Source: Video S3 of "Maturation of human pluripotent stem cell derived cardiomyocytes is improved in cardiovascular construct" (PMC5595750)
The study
The authors seed cardiomyocytes derived from human pluripotent stem cells (H7 embryonic or UTA.04602.WT induced line) on a six-day co-culture of human foreskin fibroblasts and human umbilical vein endothelial cells, which forms a vascular-like network. They compare this "cardiovascular construct" with cardiomyocytes grown alone, looking at shape, gene expression, electrical activity, calcium and drug responses.

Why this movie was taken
It is an example of contractility in the cardiovascular construct, filmed at 10x magnification for a wide field; the companion movies show the monoculture and the construct at 20x. Single panel, apparently transmitted light, with no fluorescent marker, so colours report no label. No drug is mentioned. Cell line, culture day, frame interval and scale are not stated; no clock or scale bar is printed.

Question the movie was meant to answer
Is there contraction in the construct, and if so, where in the field, how extensive is it, and how is its timing related between regions?

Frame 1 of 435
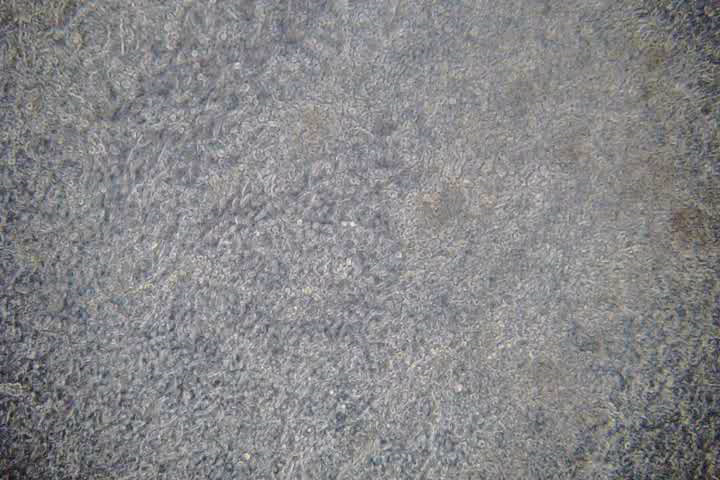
The construct is a living sheet of three human cell types: cardiomyocytes derived from pluripotent stem cells, seeded over fibroblasts and endothelial cells that had six days to form a vessel-like network. Stem cell-derived cardiomyocytes typically beat without a nerve or external pacemaker. Their membranes depolarise spontaneously, calcium enters through L-type channels and triggers further release from the sarcoplasmic reticulum, and myosin then pulls on actin until calcium is pumped away. Gap junctions carry the depolarisation between myocytes, while fibroblasts and matrix transmit the pull mechanically and can also slow or interrupt conduction. The movie therefore tests whether the tissue contracts, how widely, and whether separate regions share one rhythm or follow their own pacemakers.

Here the cells form a dense, apparently confluent layer across the whole field, with some elongated, locally aligned texture and scattered small, bright, rounded cells or debris on top. Without a label, cardiomyocytes cannot be told from the supporting cells, and no vessel-like tubes can be traced with confidence. One frame cannot show whether the myocytes are relaxed or shortened, so it serves as a positional reference. Later displacement will need careful reading, because a contracting patch also drags passive neighbours.

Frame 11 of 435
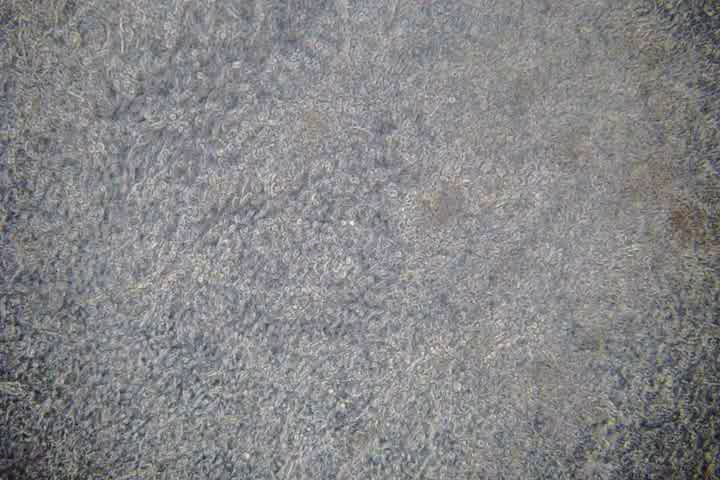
The construct is probably finishing the relaxation of a beat that began before the recording. Patches in several parts of the sheet, most clearly toward the lower left, slide back together over the first few frames; most of this return is done by frame 5 and very little remains by frame 11. A fast return that slows toward a resting position is what myocytes should show as calcium is pumped back into the sarcoplasmic reticulum, cross-bridges let go, and stretched matrix and fibroblasts pull the layer back.

The onset and peak are not recorded, so a relaxing tail is the likely reading rather than a complete beat. The whole field also shifts as one rigid piece, by about 0.1% of its width, up to frame 10. That is movement of the dish or camera, because contracting tissue would draw together in some places and stretch in others. The abrupt texture change at frame 11 is a video refresh and not the start of a twitch. No new contraction begins here.

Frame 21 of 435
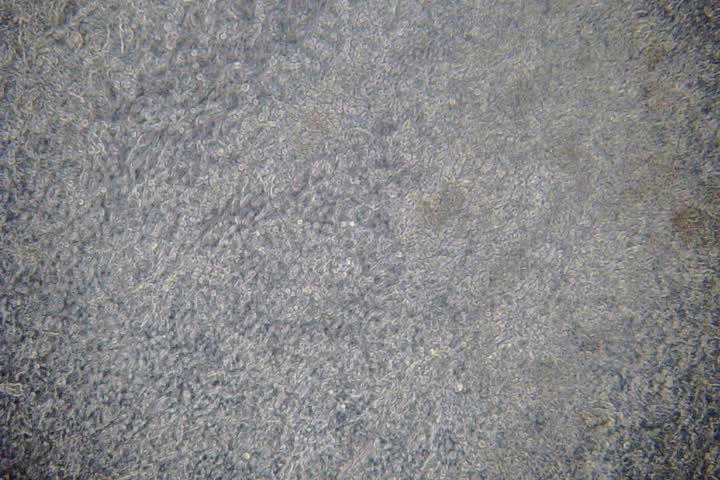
The construct contracts at the end of this interval. The sheet is at rest from frame 11 to frame 17, then starts to shorten at about frame 18, is halfway by frame 19 and has made most of its movement by frame 21. A start this abrupt after a still phase fits a calcium-triggered twitch: release from the sarcoplasmic reticulum lets many cross-bridges attach at once.

The movement is too small to see easily, at most about 0.4% of the field width, but it has the geometry of contraction. Tissue in the lower left is pulled up and inward, tissue in the upper right is drawn down toward the middle, and the lower right converges on a zone near its lower margin, while strips between these zones are stretched. Widely separated regions reach half-shortening within about one frame of each other, so they probably share one electrical trigger, spread through gap junctions. The video refresh at frame 21 changes the texture as well, but the shortening began about three frames before it.

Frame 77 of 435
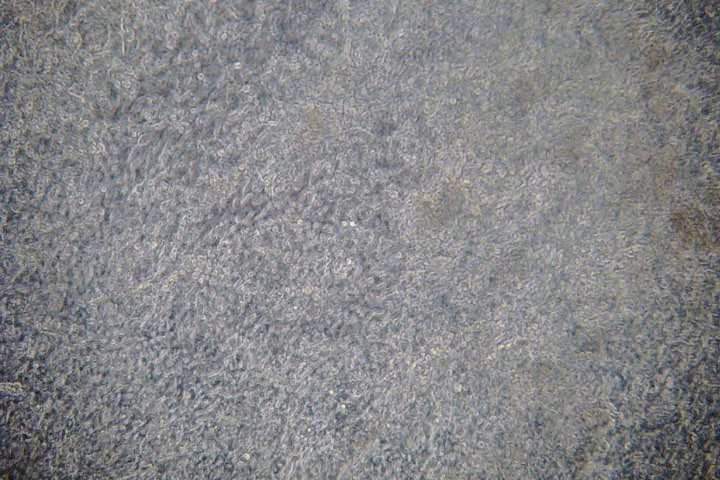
The construct completes one beat and makes a second from frame 21 to frame 77. The first contraction peaks at about frame 24 and is half relaxed by frame 30. The second starts near frame 51, peaks at frame 57 and is half relaxed by frame 63, and the sheet is back at rest by frame 77. Shortening takes only a few frames and the return is slower, as expected when calcium release is abrupt and its removal into the sarcoplasmic reticulum is gradual.

The two beats have nearly the same size and pull each region the same way, so the same myocytes are probably driving both. About 33 frames separate them. No drug or pacing is described, so a spontaneous pacemaker within the myocyte layer is the likely source. The paired bright cells near the centre move too, by only about 0.05% of the field width, which shows how little tissue there is displaced.

The dense patch near the right edge changes outline mainly at video refreshes, but the tissue around it moves in time with the rest of the sheet.

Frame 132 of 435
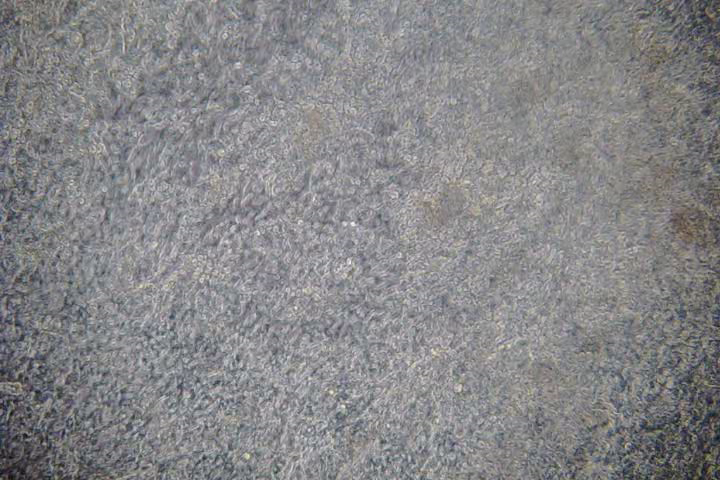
The construct beats twice more from frame 77 to frame 132, with the same strength and pattern. Contractions start at about frames 83 and 116, peak at about frames 90 and 122, and are half relaxed by frames 95 and 128, so at frame 132 the sheet is nearly back at rest. Each stays beyond half-shortening for about 11 frames, and rests for longer than that before the next, which gives the myocytes time to clear calcium.

The interval is again about 32 to 33 frames, so one regular pacemaker is probably in control. The lower left, the upper right, the centre and the right side all shorten together in both beats; separate pacemakers would drift apart in phase.

The oblique strand on the left lies in a zone that is squeezed at each beat and returns to its place afterwards. That full return, beat after beat, argues against contracture or fast compaction by fibroblasts.

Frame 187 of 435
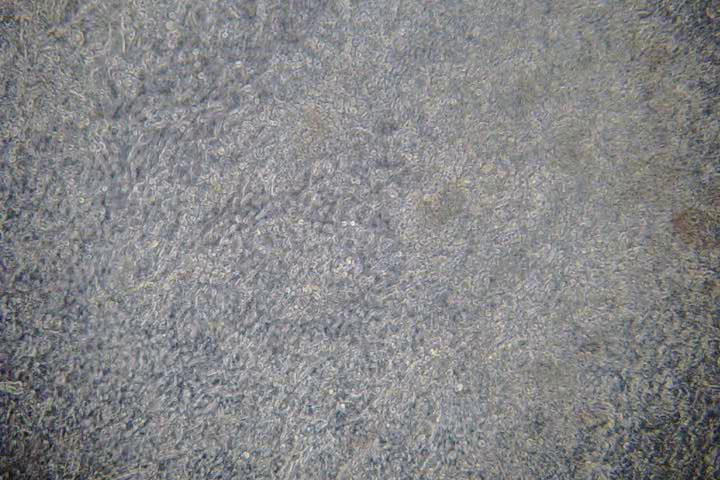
The construct makes two contractions from frame 132 to frame 187, and frame 187 catches the second close to its strongest shortening. They begin near frames 145 and 177 and peak at about frames 151 and 184. The first of the two comes slightly early, after about 29 frames instead of 32 to 33, and the next follows after 32, a small variation for a pacemaker of spontaneously active myocytes. All regions shift their timing together, which favours one shared trigger over independent sites.

The oblique strand on the left fades around frame 150, when the sheet is almost fully shortened and the tissue around the strand is compressed by about 1%. The contraction may tilt it or lift it slightly out of focus, but the whole field also shifts and the video refreshes then, so the cause of the fade is not settled.

The paler look of the dense patch by the right edge at frame 187 cannot be separated from refresh, although the tissue at the patch is displaced with the rest of the sheet.

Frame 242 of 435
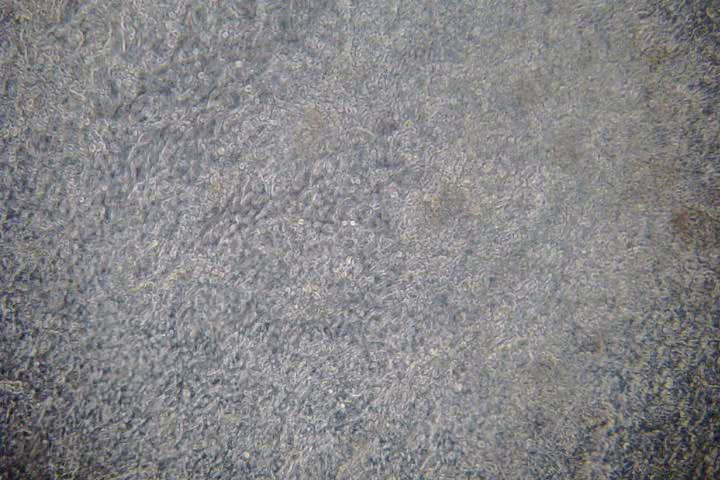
The construct relaxes, beats once, and starts another contraction from frame 187 to frame 242. The sheet is half relaxed by about frame 190. The next beat starts near frame 208, peaks at frame 214 and is half relaxed by frame 220, and a fresh shortening begins at about frame 240 and is three-quarters complete at frame 242. Between beats, around frames 200 to 206, the layer is almost perfectly still, which matches myocytes with low calcium and few attached cross-bridges.

The beats are about 32 frames apart, with the same size as before. The paired bright cells near the centre, the strand on the left and the tissue at the dense patch by the right edge all take part, each moving its own small distance and returning. The patch's changes in tone and outline do not follow the beat, so they are image flicker.

The dish and matrix probably restrain the layer, so movement of a fraction of a percent says little about the force the myocytes develop.

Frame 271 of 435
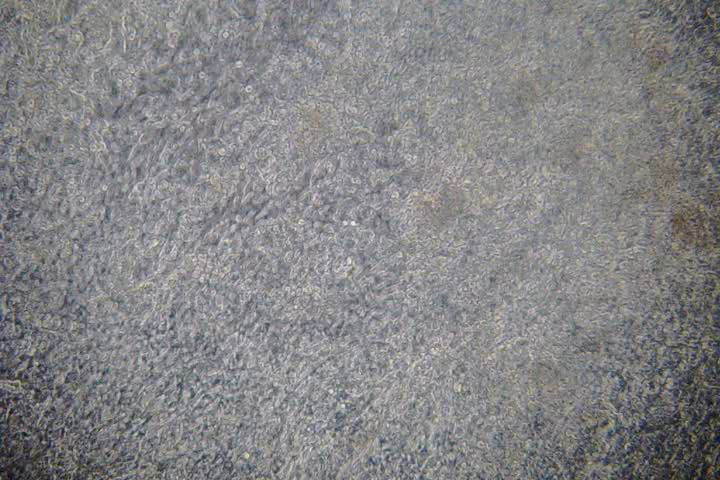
The construct completes one beat from frame 242 to frame 271 and is at rest, just about to contract again, when the interval ends. Shortening peaks at about frame 247, half of it is lost by frames 252 to 253, and the sheet settles into its resting position by about frame 262. The fast first part of the return and its slower tail fit calcium reuptake into the sarcoplasmic reticulum followed by passive recoil of fibroblasts and matrix.

The pull is not evenly spread. Tissue in the lower left and lower right draws together toward local convergence zones, and the strips between are stretched, so some areas either contain more contracting myocytes or are less firmly held. The dense patch by the right edge moves with its neighbours at each phase, with no separate rhythm. Its changes in tone do not follow the beat and come from image refresh.

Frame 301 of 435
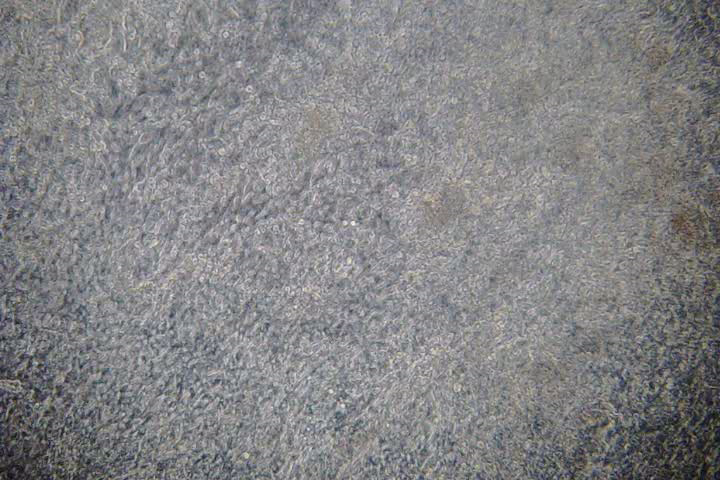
The construct beats once from frame 271 to frame 301. Contraction starts almost at once, peaks at about frame 277 and is half relaxed by frame 284, and the sheet is at rest by frames 296 to 301. The onset comes about 32 frames after the previous one, so the rhythm is unchanged.

The dense patch by the right edge is not the source of this beat. It looks broad around frames 276 to 281, when the sheet is shortened, and compact at frames 296 to 301, when the sheet is relaxed, which is the wrong way round for a patch that squeezes itself. Its apparent width is also changed by image refresh and does not follow the beat reliably. The tissue at and just inside it is stretched during contraction, by around 1%, while the lower left, the lower right and the upper right draw together. The patch is therefore more likely pulled by stronger neighbours than pulling on them. Its cell type stays unknown.

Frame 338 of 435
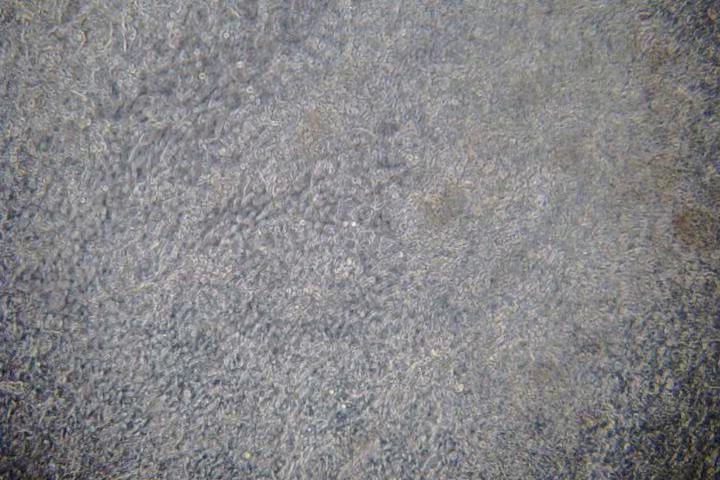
The construct beats once from frame 301 to frame 338 and has just completed the shortening of a second beat at the end. The first contraction starts near frame 302, peaks at about frame 310 and is half relaxed by frame 315; the next starts near frame 333 and is almost at full shortening at frame 338. The interval is about 31 frames, and both peaks match the earlier ones in size, so calcium release and reuptake appear steady from beat to beat.

The dense patch by the right edge keeps changing its apparent width, narrow at frame 319 and wider from frame 326 although the sheet is relaxed at both times, so those changes are flicker and not its own twitch. Displacement of the tissue there does follow the common rhythm. The paired bright cells near the centre also move slightly with each beat. The lower-right convergence zone reaches half-shortening a fraction of a frame after the rest; this could be a conduction delay or slower mechanical loading.

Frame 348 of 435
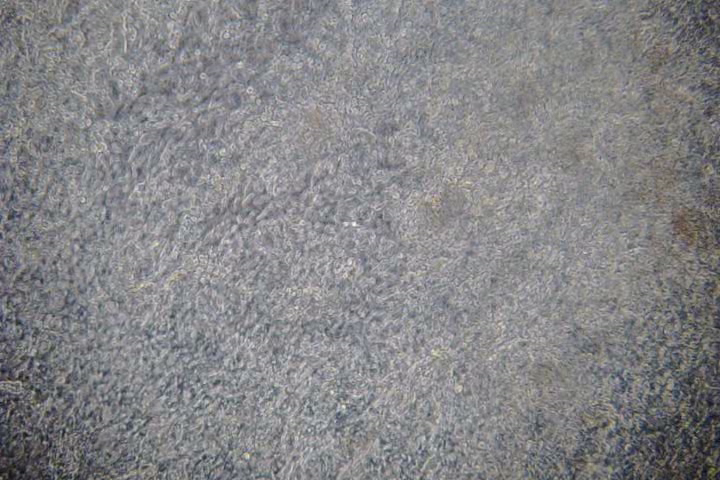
The construct holds its strongest shortening at frames 338 to 341 and then relaxes. The peak is at about frame 340, half of the movement is lost by frames 345 to 346, and about a quarter of it remains at frame 348. Tissue in the lower left moves back outward and down, tissue in the upper right moves back up, and the lower right spreads again, all at once, as cross-bridges detach while calcium is pumped away.

The narrowing of the dense patch at frame 341 is not a local contraction. It happens in a single step at a video refresh, when the sheet as a whole is at its peak and hardly moving, whereas the true relaxation runs smoothly through the following frames.

Separate regions relax with similar timing, within about two frames for most of the field. A common end to the contraction suggests that the myocytes were activated together and have similar calcium handling, although stiff shared matrix would also bring their return into step.

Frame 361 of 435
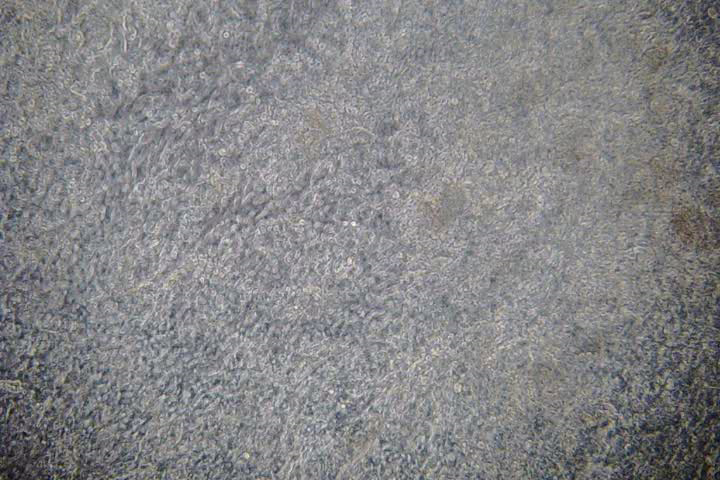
The construct finishes relaxing and then rests. About a quarter of the last contraction remains at frame 348, almost none by frame 352, and the sheet stays in its resting position to frame 361. This is the quiet phase between beats, when calcium is low, few cross-bridges pull, and the pacemaking myocytes are probably drifting back toward threshold.

The dense patch by the right edge seems to broaden at frame 352 and to extend outward by frame 361, but the tissue is still at these times, so neither change is a contraction or a relaxation. The sharpening of texture across the sheet at frame 361, including in the second dense patch right of centre, is the video refresh.

The paired bright cells near the centre are back where they stood in earlier rests, apart from slow rigid movement of the whole field. The layer therefore recoils fully after each beat and shows no lasting shortening.

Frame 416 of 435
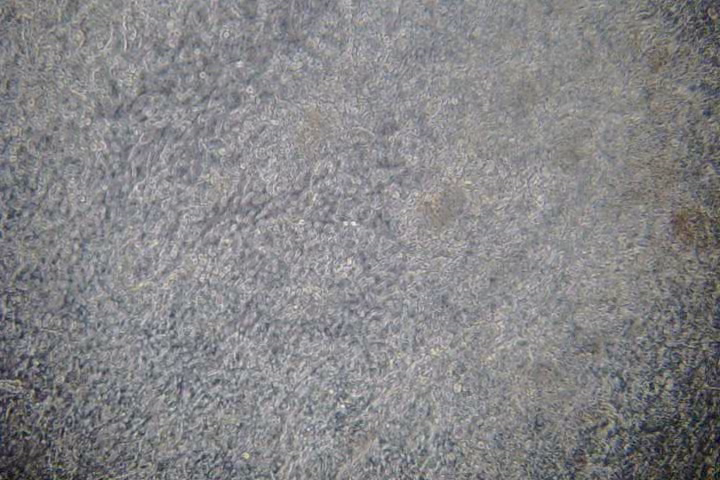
The construct beats twice from frame 361 to frame 416. Contractions start near frames 363 and 395, peak at about frames 371 and 401, and are half relaxed by frames 376 and 408; by frame 416 the sheet is close to rest. The interval is about 32 frames and the peaks are equal, so the shared rhythm has held without visible fatigue.

Regions far apart, from the lower left to the upper right and the right edge, reach half-shortening within about a frame of each other in both beats. Gap-junction spread among connected myocytes explains this best. Mechanical pull through the matrix contributes to the movement, but separate local convergence zones suggest several contracting areas and not one area dragging the rest.

The dense patch by the right edge is compact at frame 379 and wider at frame 389, after the contraction has ended, so its outline is not a guide to the beat. Its tissue, and that of the second patch right of centre, moves slightly in step with the sheet.

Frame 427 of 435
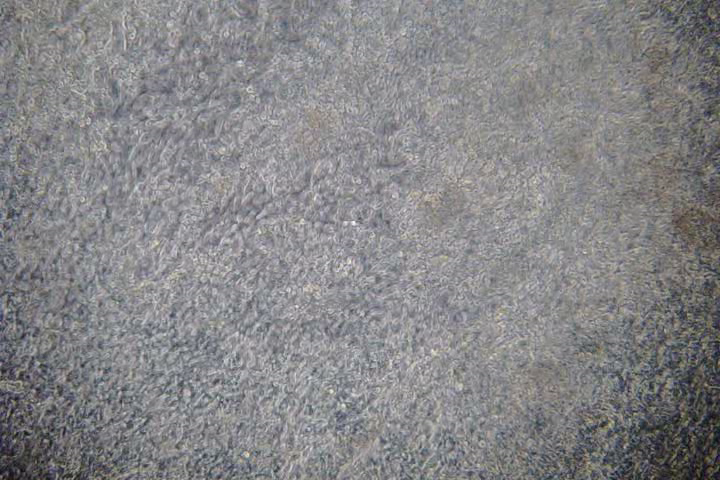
The construct contracts early in this interval. Shortening starts at about frame 419, is close to half complete at frame 420, nearly three-quarters complete at frame 421 and at its peak by frames 426 to 427. Only about 24 frames separate this contraction from the previous one, against 29 to 33 between all earlier pairs, and the sheet had not quite returned to its usual resting position when it began.

The early beat appears in the lower left, the centre, the upper right and the right side together, and it reaches the same size as the others. A premature impulse that spread through the same coupled myocytes, or a brief speeding of the pacemaker, would explain it; one early beat cannot separate these. Its full size suggests that the sarcoplasmic reticulum had refilled enough despite the shorter rest.

The dense patch by the right edge looks broader at frame 421. That step coincides with a video refresh, and the sheet is shortening then, so the broadening is not a sign of relaxation.

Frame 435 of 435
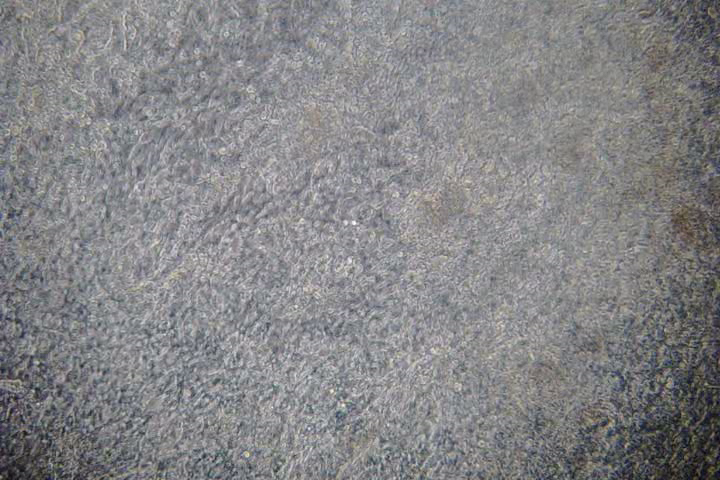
The construct relaxes from its last contraction as the movie ends. The sheet is fully shortened at frame 427, half relaxed by about frame 432, and about a quarter of the movement remains at frame 435. This return follows the same time course as those after earlier beats, so the early timing of the last contraction did not visibly slow calcium reuptake or cross-bridge release.

The step at frame 431, when the dense patch narrows and the texture sharpens, belongs to the video refresh, which recurs every ten frames through the whole movie. The contractions cannot come from it: they recur about every 31 frames, start at any point of the refresh cycle, and displace different regions in different, repeatable directions.

The recording holds fourteen contractions, almost equal in size. The sheet recoils after each, with no sign of compaction beyond slow rigid rotation of the field. The site of the pacemaker and the conduction speed remain unknown without a voltage or calcium recording and a stated frame interval.

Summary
The construct is a sheet of stem cell-derived cardiomyocytes on fibroblasts and an endothelial network, and it beats throughout the movie. After the tail of an earlier beat, fourteen contractions peak at about frames 24, 57, 90, 122, 151, 184, 214, 247, 277, 310, 340, 371, 401 and 427. Successive beats are 29 to 33 frames apart, except the last, which comes after about 24. Each shortens quickly, mostly within about three frames, stays beyond half-shortening for about 11 frames, and relaxes more slowly. This shape fits abrupt calcium release and gradual reuptake into the sarcoplasmic reticulum. The peaks are nearly equal.

The movement is tiny, typically about 0.07% of the field width and at most about 0.4%, so it is easily missed beside a video refresh that changes the texture every ten frames. The outline changes of the dense patch by the right edge come mainly from that refresh. The field also rotates slowly by less than half a degree, as a rigid body.

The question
Yes, the construct contracts, and the contraction spans the field. About nine-tenths of the area makes a repeatable displacement in time with the beat, largest in the lower left and clear also in the lower right, upper right and right side; much of the upper left moves least. Passive tissue is dragged too, so the area of active myocytes may be smaller. Regions reach half-shortening within about one frame of each other in every beat, including the early one (compare frames 17 and 24, or 361 and 371). This supports one shared rhythm, most likely carried by gap junctions, and gives no evidence of independent pacemakers. The lower-right zone lags by about 0.4 frame and the upper left leads by about 0.2. Motion order need not follow electrical order: in a spontaneously beating monolayer, excitation spread one way while contraction began at several sites (PMC7511828). Beat rate and conduction speed cannot be given without a frame interval.

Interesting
The last beat is premature: it starts about 24 frames after its predecessor, before rest is quite complete, yet it is full-sized and field-wide. A premature impulse or a brief pacemaker change could cause this. Confidence is high for the timing, low for the cause. A longer recording with voltage imaging would test it.

The sheet shortens toward several local zones, in the left centre, lower left, lower right and upper right, by about 1%, while tissue between them and beside the dense patch at the right edge is stretched. These zones may hold more myocytes or looser anchorage; the edge patch looks pulled, not pulling. Confidence is high for the pattern, low for cell identity. Troponin T and endothelial staining of the same field would separate these.

Local shortening runs modestly along the oblique tissue texture, about 28 degrees away at the median against 45 expected by chance. Matrix and fibroblasts may align the myocytes; confidence is moderate. Actin and collagen orientation mapping with optical mapping would test it.

In the companion monoculture movie, at twice the magnification, a smaller part of the field (about 40% against 84%) passes the same displacement threshold. This fits larger beating areas in the construct, but it is one field of each. Fibroblasts can link myocytes electrically, though they slow the signal (PMC3123623), so support of the layer, alignment and coupling are all possible reasons. Calcium imaging with a gap-junction blocker would distinguish them.

